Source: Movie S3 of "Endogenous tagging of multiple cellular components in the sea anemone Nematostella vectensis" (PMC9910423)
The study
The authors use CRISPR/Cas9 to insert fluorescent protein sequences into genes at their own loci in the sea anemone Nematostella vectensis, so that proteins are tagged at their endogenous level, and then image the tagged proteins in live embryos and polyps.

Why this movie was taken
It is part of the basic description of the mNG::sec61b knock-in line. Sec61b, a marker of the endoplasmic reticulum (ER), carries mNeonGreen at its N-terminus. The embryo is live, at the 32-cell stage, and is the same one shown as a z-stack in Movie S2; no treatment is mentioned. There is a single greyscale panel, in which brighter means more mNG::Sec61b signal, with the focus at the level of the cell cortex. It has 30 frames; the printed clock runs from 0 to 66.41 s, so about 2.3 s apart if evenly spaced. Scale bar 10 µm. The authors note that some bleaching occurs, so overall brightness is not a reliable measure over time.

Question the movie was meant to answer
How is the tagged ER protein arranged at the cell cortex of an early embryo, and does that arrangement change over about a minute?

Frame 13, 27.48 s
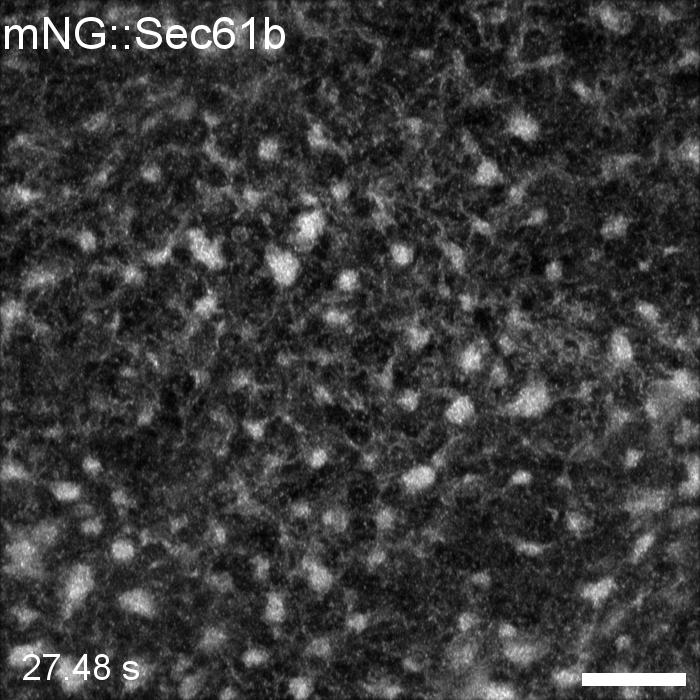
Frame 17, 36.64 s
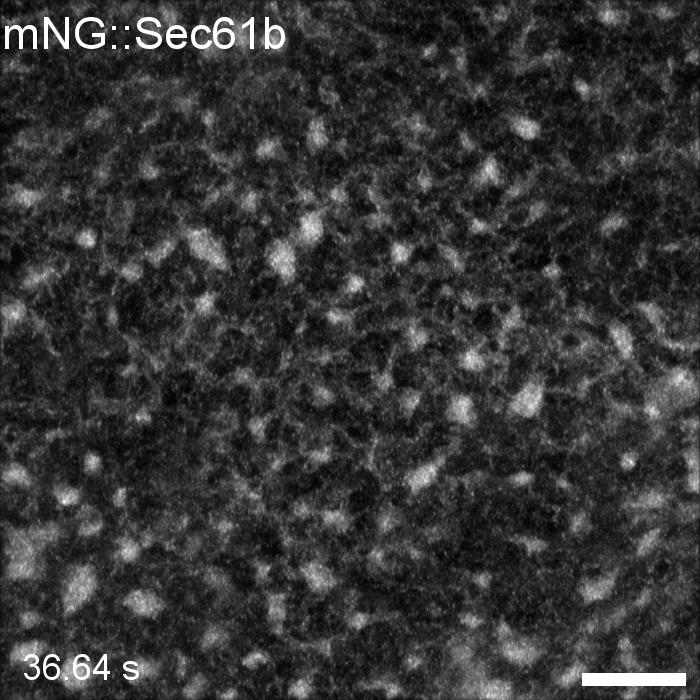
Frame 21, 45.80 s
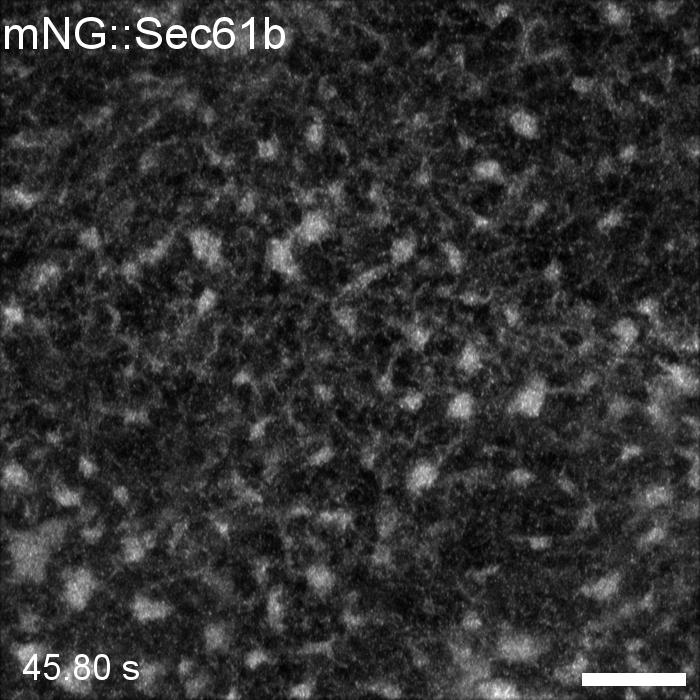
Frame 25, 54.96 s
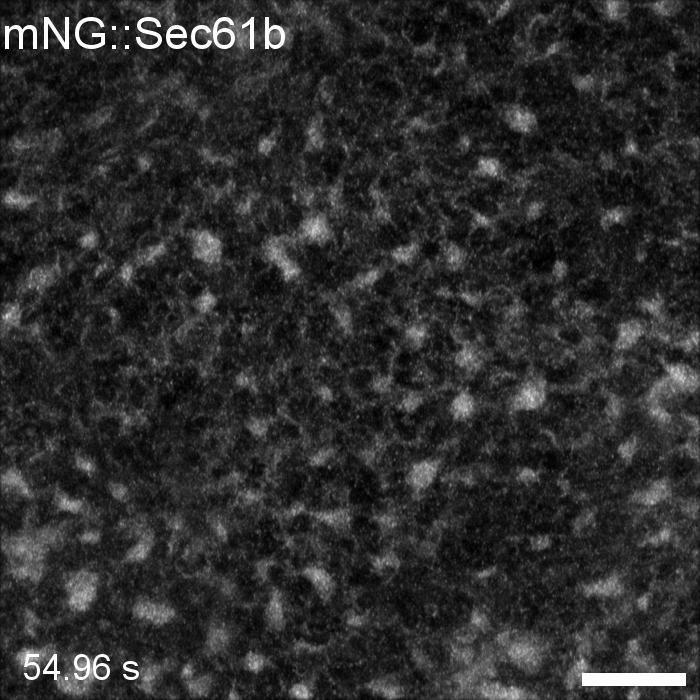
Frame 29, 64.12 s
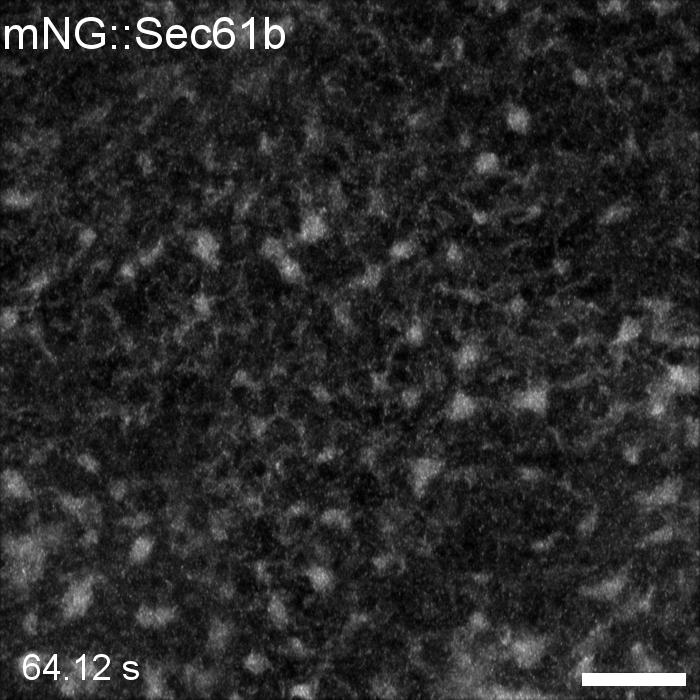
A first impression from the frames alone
ER patches and mesh gain one shared slant across most of the field, not only on the drifting side. Seen: early on, most patches are round or point in mixed directions. From about 30-45 s, rods and strands rising toward the upper right appear in widely separated places. A bent strand left of the brightest pair gives way to a straight slanted rod. A second slanted line appears at the left edge. The central patch and its neighbour line up along a similar slant, and the lower-right patches stretch the same way. The upper-left mesh also looks streaked in this direction. The brightest pair is an exception: its rod lies roughly across the slant. Inference: a common slant over tens of micrometres suggests a large-scale cue such as a microtubule array, cortical tension before cleavage, or cell-shape change. The notes reported the shared slant on the drifting side only. Raster skew is an unlikely cause, because the drift is far too slow to shear a patch of a few micrometres within one frame.

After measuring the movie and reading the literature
ER patches do not share one slant
In this one-minute movie of a sea anemone embryo a few bright ER patches become slanted rods, but the patches as a group do not line up (36 of 71 turn towards the slant and 35 away), while the fine mesh between them tilts only very slightly for an unknown reason.

The tests that could settle the cause cannot be run: there is one embryo, one field, no fixed control, and no cytoskeletal or division marker. What can be tested is whether the slant is there.

Cortical ER here is a fine mesh studded with bright patches. Some of the events the first reader saw are real: the bent strand left of the bright pair straightens into a rod at about 33 deg and the left-edge strand lengthens along a similar line. Others go against the claim. The central patch was slanted at the start and finishes steeper and rounder, and one of the bright pair becomes a rod across the slant.

As a population, patches do not line up. Of 106 patches, 71 could be followed throughout; 36 turned towards the slant and 35 away, and the mean change includes zero (+0.026, CI -0.016 to 0.068). The untracked set agrees (S=0.04 early, 0.06 late). Artificial stretches show that alignment like a 10% stretch would have been seen; a bias of 5% or less is not excluded. Patches do lengthen (45 of 71), in mixed directions. The lower right is aligned near 30 deg from the first frames, so part of the slant is not new.

The mesh behaves differently. With patches masked, its relative anisotropy near 40 deg rises slowly from about 0.02 to 0.07, in 4 of 4 quadrants, at every block size (p=0.004-0.011) and beyond the range of the gastrula movie. It is small, like a 2-4% stretch, begins without the claimed onset at 30-45 s, weakens at longer lag (p=0.07-0.43), and ends at a level ordinary for single planes of Movie S2. Pooled raw aligned energy stays flat as contrast fades, which hinted at a persistent component being unmasked; but by quadrant it rises in two, is flat in one and falls in one, so that account is incomplete. Global strain (0.3%) is too small, focus does not soften and scan noise points elsewhere, in agreement with the first reader on raster skew.

The paper reports tubules, patches and bleaching, no orientation, and no figure shows the embryo cortex. The nearest result opened is flow-aligned actin in the worm cortex; others concern spindle ER or a cortical ER domain.

I conclude that a shared slant of the ER patches is not real as described. A weak mesh bias is measured in this field; whether it is biological, and what causes it, is untested.

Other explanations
1. Weak true ordering of the mesh: about 0.4. For: 4 of 4 quadrants, all block sizes, survives dropping any margin (0.049-0.058 at 31-43 deg), exceeds the S4 range. Against: one field, fades at longer lag, total only like a 2-4% stretch. A cause by microtubules, cortical tension or coming cleavage is untested.
2. Unmasking by fading contrast: about 0.2; see above. The quadrant result weakens it.
3. Passive stretch: about 0.1. 122 of 210 spots tracked: deviatoric strain 0.3% (CI 0.1-0.8%), dilation 3.4%, rotation about 1.4 deg. Quadrant fits reach 1.4-1.5% (UR at 55 deg, LR at -22 deg). Tracks are noisy (median residual 6.6 px), so a local contribution is not excluded.
4. Focus change: the fine-to-coarse ratio rises slightly (UL 0.050 to about 0.058), against plain defocus; a small change of plane is possible.
5. Raster skew, scan noise, fixed pattern: unlikely. Frame-difference anisotropy is 0.06 at 87-89 deg early and late; fixed-pattern correlation about 0.01.
6. Saturation: about 0.6% of pixels, nearly constant; not a cause.

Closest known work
Nearest: PMC5117871 (opened at passages), C. elegans cortical flow compresses and aligns actin, measured by nematic order with flow. Same: orientation order in an early embryo cortex. Differs: actin, with a measured flow; no ER.
PMC9910423 (opened in part): the source; tubules and patches, no orientation.
PMC4331435 (opened at passages): ER aligns with the mitotic spindle in early Drosophila embryos; spindle ER, not cortical patches.
PMC6932760 (opened at passages): Reticulon-like 1 at spindle poles depends on microtubules, not actin, in Drosophila.
PMC5640700 (opened at passages): a cortical ER domain in ascidian embryos; localised, no orientation order.
Seven searches found no paper on a common orientation of cortical ER patches or mesh. What would be left as new is only the weak mesh bias in one field.

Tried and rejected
Patch and mesh pooled in one structure tensor: rises 0.02 to 0.058 but mixes the two and the quadrants have different axes. Added noise as the cause of patch lengthening: rejected. Defocus, scan noise, fixed pattern and global strain as sole cause of the mesh trend: insufficient. Pure unmasking of a persistent aligned component, which I had favoured after a check, was downgraded because the raw trend differs among quadrants. Block-matching displacement was noisy and is used only as a rough guide. Two slips in my first draft are corrected: there were seven literature searches, not eight, and the patch test does not exclude a bias of about 5% stretch.

